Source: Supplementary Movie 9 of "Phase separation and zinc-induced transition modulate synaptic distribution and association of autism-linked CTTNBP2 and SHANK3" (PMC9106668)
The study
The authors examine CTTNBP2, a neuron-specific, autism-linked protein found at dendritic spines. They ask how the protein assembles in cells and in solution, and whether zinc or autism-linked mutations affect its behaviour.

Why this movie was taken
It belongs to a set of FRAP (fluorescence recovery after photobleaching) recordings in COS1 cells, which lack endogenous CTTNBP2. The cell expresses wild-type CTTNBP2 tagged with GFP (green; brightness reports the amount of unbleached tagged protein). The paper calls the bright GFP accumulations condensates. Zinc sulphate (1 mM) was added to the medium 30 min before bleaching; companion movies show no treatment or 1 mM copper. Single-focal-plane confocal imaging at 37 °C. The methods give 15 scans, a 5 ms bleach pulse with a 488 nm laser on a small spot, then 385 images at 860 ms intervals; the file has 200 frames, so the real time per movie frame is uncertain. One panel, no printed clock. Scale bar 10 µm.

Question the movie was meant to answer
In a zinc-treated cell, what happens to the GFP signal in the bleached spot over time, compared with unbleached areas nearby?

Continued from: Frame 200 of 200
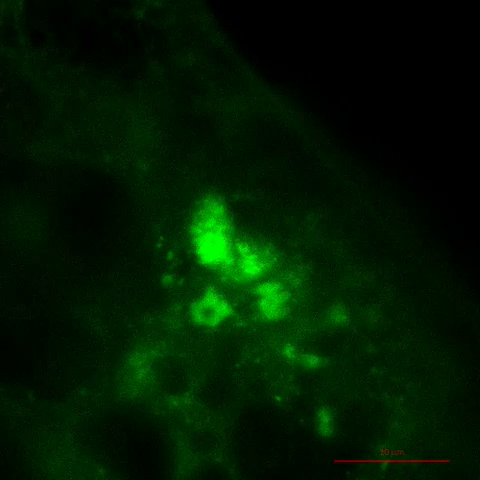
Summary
CTTNBP2 is a self-associating scaffold that can gather into condensates through many contacts. In this COS1 cell, 30 minutes into zinc treatment, it had already formed lobed condensates about 2 to 6 µm across, with small puncta and a dim cytoplasmic pool. For 15 frames (about 13 s if each frame is one 860 ms scan) they held steady, which could not distinguish balanced exchange from a locked network. At frame 16 the laser halved the GFP signal in the middle of the star-shaped condensate, in a core about 1.5 µm wide, and took about 16% from its rim. Within about 5 s the rim regained roughly 40% of its small loss, and over about 20 s the core narrowed to about 1.2 µm and regained about a tenth of its loss. Recovery then nearly stopped: through frame 200, about 158 s after the bleach, the core stayed near half its earlier brightness. The star kept its points, and the neighbours neither fused nor rounded. Most CTTNBP2 inside the star is therefore probably held by long-lived contacts or rapidly recaptured, as in a gel-like or solid-like assembly. The companion untreated and copper-treated cells behave differently: their bleached spots regained about 60% of the loss. That fits zinc strengthening the contacts, although expression level and condensate shape also differ between single cells.

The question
The GFP signal in the bleached spot recovers only about a tenth of what it lost, nearly all of it early, while the unbleached neighbours keep about 99% of their brightness. Frame 1 shows the star filled, frame 16 the fresh core, frame 41 the end of the small early gain, and frames 73, 121 and 200 the core still open at similar width and depth. The movie answers clearly for this one spot in one zinc-treated cell. Three limits remain: the small early gain could be a mobile fraction or GFP returning from a temporary dark state, the real frame interval is uncertain, and the file may end before the planned recording did. One cell per treatment suggests that zinc causes the retention but cannot establish it; that needs many cells matched for expression.

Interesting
1. The whole star brightens quickly after the bleach, the rim by a larger share of its loss than the core, and then stops. A minor pool of mobile CTTNBP2, perhaps near the surface, could do this; so could GFP recovering from a reversible dark state, which is known to happen within seconds (PMC4169462). Confidence in the brightening is good, in its cause low. Repeating the bleach in a fixed cell, or with a tag that does not photoswitch, would separate them.

2. The largest condensate keeps a brighter lower part beside a dimmer upper part throughout. This could be uneven packing that cannot relax, or simply two bodies or greater thickness, and the brighter part is close to the display's maximum. Confidence is low. A z-stack and half-condensate bleaching would separate these.

3. The small puncta, the angular condensates and a faint strand beside the star, present from the first frame, stay within about 0.3 µm of their places. This suggests tethering, perhaps to actin through cortactin or to microtubules, which CTTNBP2 also binds (PMC7654188), or caging by membranes. I am fairly sure of the restraint but not its cause. Particle tracking with actin, microtubule and cortactin labels, before and after latrunculin or nocodazole, would test it.

